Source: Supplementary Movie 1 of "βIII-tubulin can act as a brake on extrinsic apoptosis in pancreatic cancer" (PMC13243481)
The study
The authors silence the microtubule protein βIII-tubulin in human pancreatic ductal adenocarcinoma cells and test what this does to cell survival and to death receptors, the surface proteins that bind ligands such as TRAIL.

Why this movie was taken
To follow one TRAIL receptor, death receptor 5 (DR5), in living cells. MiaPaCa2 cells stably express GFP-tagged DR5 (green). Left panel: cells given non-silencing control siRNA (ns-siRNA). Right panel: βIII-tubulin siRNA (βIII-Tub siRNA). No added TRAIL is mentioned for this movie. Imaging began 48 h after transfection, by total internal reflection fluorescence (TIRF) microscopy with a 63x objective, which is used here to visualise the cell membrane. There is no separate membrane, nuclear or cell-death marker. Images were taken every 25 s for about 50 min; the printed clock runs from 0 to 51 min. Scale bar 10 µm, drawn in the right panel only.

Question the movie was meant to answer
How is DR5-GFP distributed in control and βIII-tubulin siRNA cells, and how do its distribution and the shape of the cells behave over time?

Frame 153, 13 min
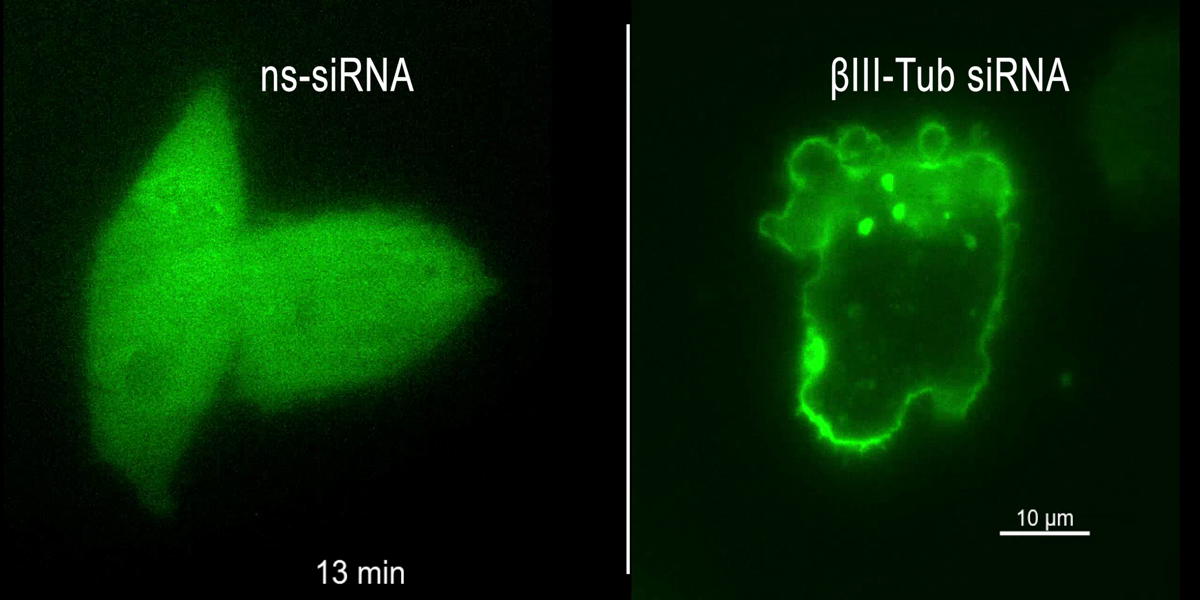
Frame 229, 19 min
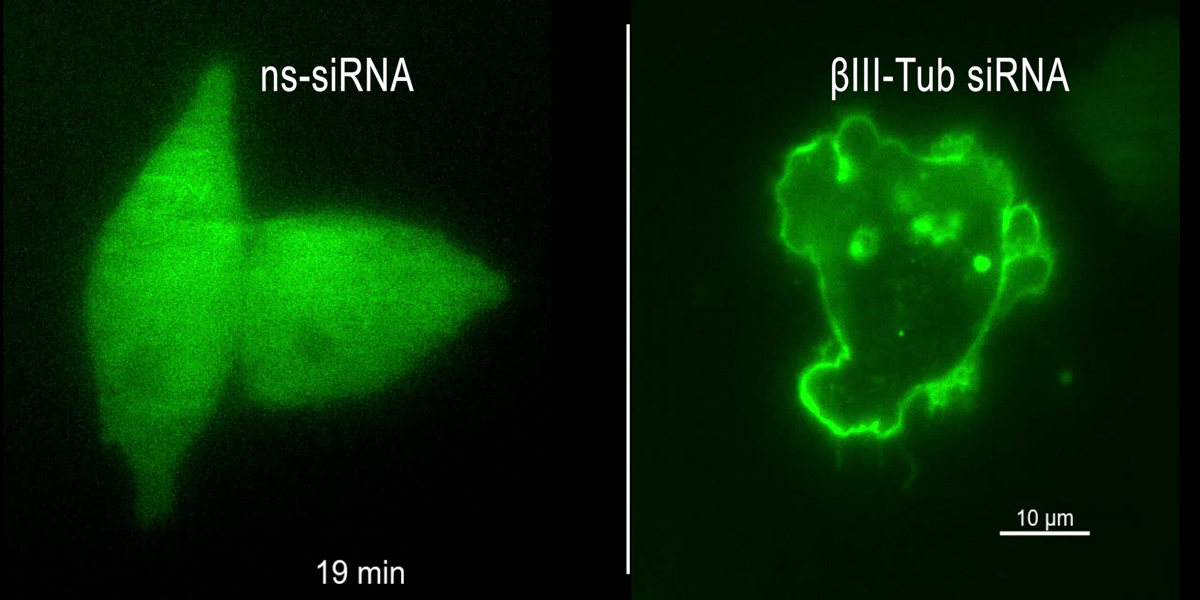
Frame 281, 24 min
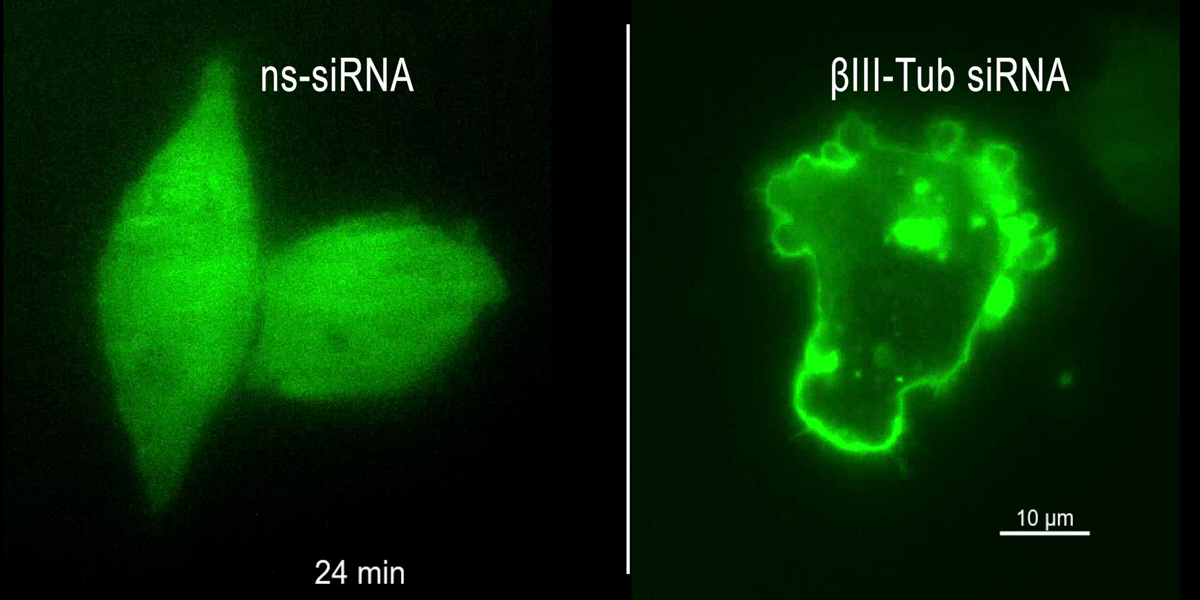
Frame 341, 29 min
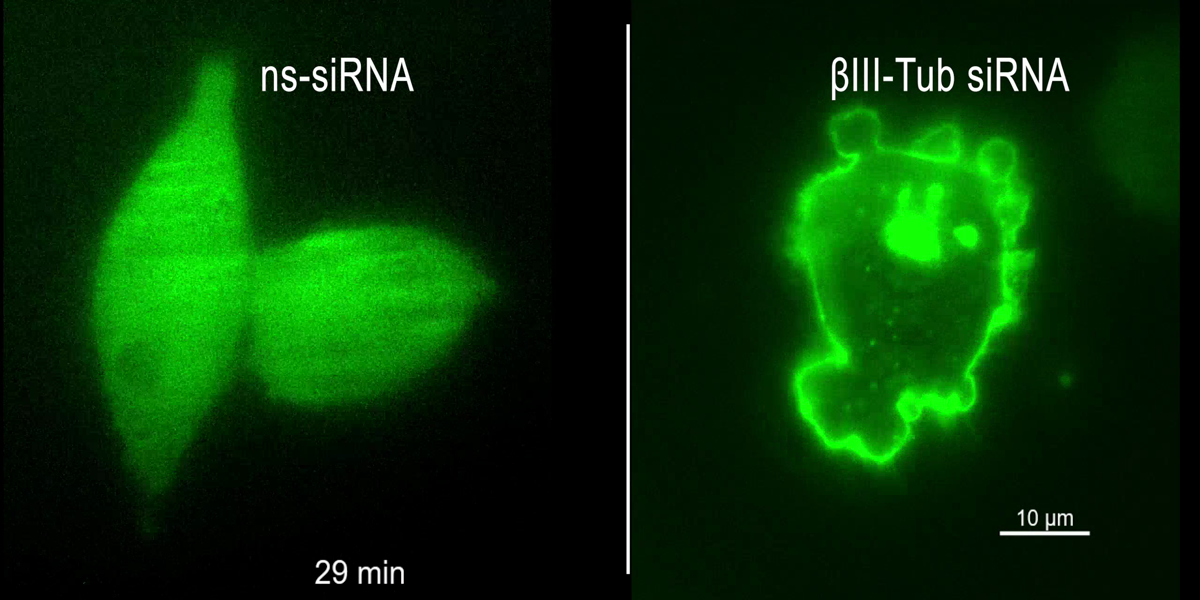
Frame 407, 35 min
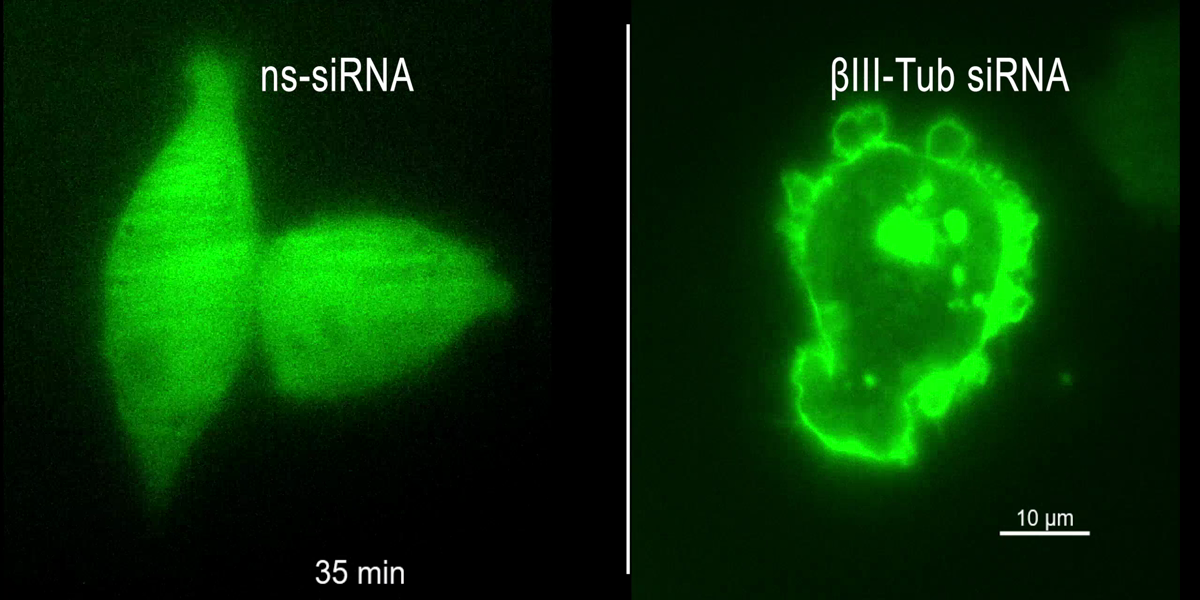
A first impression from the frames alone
Dense DR5-GFP appears almost simultaneously inside the cell and at two separate edge sites at 22 to 24 min. Frames: until about 22 min DR5 is mostly a thin rim, hollow bleb outlines and modest puncta. Within roughly two minutes the internal mass brightens and enlarges, the flank blebs fill, and a patch forms at the neck. Dense patches remain a feature afterwards, and the centre begins its main brightening at about the same time. The notes treat these as separate local events. Inference: one cell-wide change, such as a rise in contractility, a drop in membrane tension, the cell settling on the glass or the start of a caspase/ROCK1 step, could drive all of them. The sharp outside speck argues against a focus jump, but a change in display gain or TIRF angle is not excluded.

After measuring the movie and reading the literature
Bright receptor patches coincide as blebs collapse
In one blebbing cancer cell lacking βIII-tubulin, an internal lump and two edge spots brightened within about 50 seconds of each other, but at the edge this looked like a bleb caving in and a fold closing, similar events occur throughout the movie, and a shared cell-wide cause was not shown.

Blebbing cells keep pushing out membrane bubbles and pulling them back. The βIII-tubulin-silenced cell does this throughout, and DR5-GFP outlines its blebs. The first reader saw dense patches appear in several places at 22 to 24 min and proposed one cell-wide cause.

The limits come first. This is one event in one cell; Movie 2 lasts under a minute, and there is no membrane, contraction or caspase marker. Cause is untested.

What is seen is a coincidence at three of the four named sites. The internal mass and the right flank take their largest steps at 22.1 min, and the left neck follows one 25-second image later. The right neck does not respond, the centre rises smoothly, and the flank patch mostly clears within about two minutes. Neighbour, background, control cells and the outside speck stay flat, so no focus or gain jump occurred.

Image by image, the flank patch forms as hollow blebs shrink and turn solid, and the neck patch as an existing fold closes. That the density is folded membrane is inference. It does not generalise: of the 24 strongest edge fillings, I judged about 8 bleb collapse and 2 fold closure. Summed flank signal also rose, so rearrangement alone is not enough.

Is there one cause? The whole-cell step is the movie's highest and a permissive test calls it unusual. The stricter tests are marginal: sectors give p = 0.06 to 0.10, and triple coincidence 0.09 to 0.28. Outside the three sites the cell is ordinary, the sites are uncorrelated at other times, and the footprint does not shrink.

The idea that dense patches begin here is partly a display effect. At a fixed brightness cut, 2 of 34 fillings precede the event. Once the movie's slow brightening is allowed for, 21 to 24 of 48 to 58 do (fewer with a stricter cut). A modest burst at 22 to 24 min remains, and counts for the first reader. A shared cause is therefore not supported, nor fully excluded.

The paper shows this cell before and after, at 16 and 25 min in Fig. 4J, and reports clustering with blebbing, not timing. Supplementary Fig. 5 shows fixed cells. The nearest mechanism is a published bleb-retraction model with membrane wrinkling. Imaging more silenced cells with a membrane dye, as a DR5-to-membrane ratio, would decide whether these patches are receptor clusters or membrane shape.

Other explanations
1. One cell-wide mechanical or death step. About 22%. For: onsets within 50 s, highest mean step, burst at 52-57. Against: 1 event only; rest of cell ordinary, right neck silent, no shrinkage, no coupling at other times. A weak pulse confined to bleb-bearing edges is not excluded.

2. Cell or edge settling into the TIRF layer as common cause. About 12%. For: slow ramp, rising flank sum, slightly growing footprint. Against: no centre step. May contribute locally.

3. Focus, gain or angle jump. About 1%. Against: neighbour, background, control cells and speck flat. The slow ramp plus clipping does create much of the apparent onset of dense patches.

4. True DR5 clustering at the edge (explains a patch, not the synchrony). For: fixed-cell clusters and multimeric DR5 in the paper. Against: flank patch reverses and follows bleb shape. Untested without a membrane dye.

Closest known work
Nearest for the cell: PMC13243481 (source, opened). Same cell, clustering and blebbing reported; timing not.

Nearest for the mechanism: PMC4632591 (opened). Same: blebs retract over 1-2 min and membrane wrinkles if cortex shrinks faster. Differs: a model, no DR5. What is left as new: only the sight of a DR5-GFP-labelled bleb turning into a dense knot, and its timing with the internal mass, once.

PMC13213987 (opened): membrane proteins gather at invaginations under blebs. Differs: these form in expansion and fade in retraction, opposite to the flank patch.

PMC6298406 (opened): tubulin binds DR5, and tubulin silencing raises surface DR5 and apoptosis. Differs: no dynamics in the passages read.

PMC8087448 (opened): cleaved ROCK1 drives apoptotic contraction and blebbing. Supports the rival's plausibility; no receptor imaging in the passages read.

PMC5680588 (opened), PMC8514705 (opened): intracellular death-receptor accumulation, and constitutive endocytosis with supply from the trans-Golgi. Same: an internal store. Differs: no edge events.

PMC7339229 (abstract only): microtubule loss causes blebbing through GEF-H1/Rho/ROCK.

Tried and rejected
Focus, gain or angle jump: rejected. Cell shrinkage: none. Change point in the centre at the event: only a broad break at 20 min. Robust-z synchrony count: event p = 0.75-1.0, but it penalises large steps. Block permutation, normalised, mean step p = 0.001-0.02; the block-count version p = 0.007-1.0. Distrusted because one patch spans several blocks; replaced by sectors, p = 0.06-0.10, and triple coincidence, 0.09-0.28. My expectation that edge fillings are generally bleb collapse failed: about 8 of 24. The 2, 5, 27 count at fixed threshold suggested a regime change at 22 min; brightness normalisation removed most of it but left a modest burst. Movie 2 is too short.

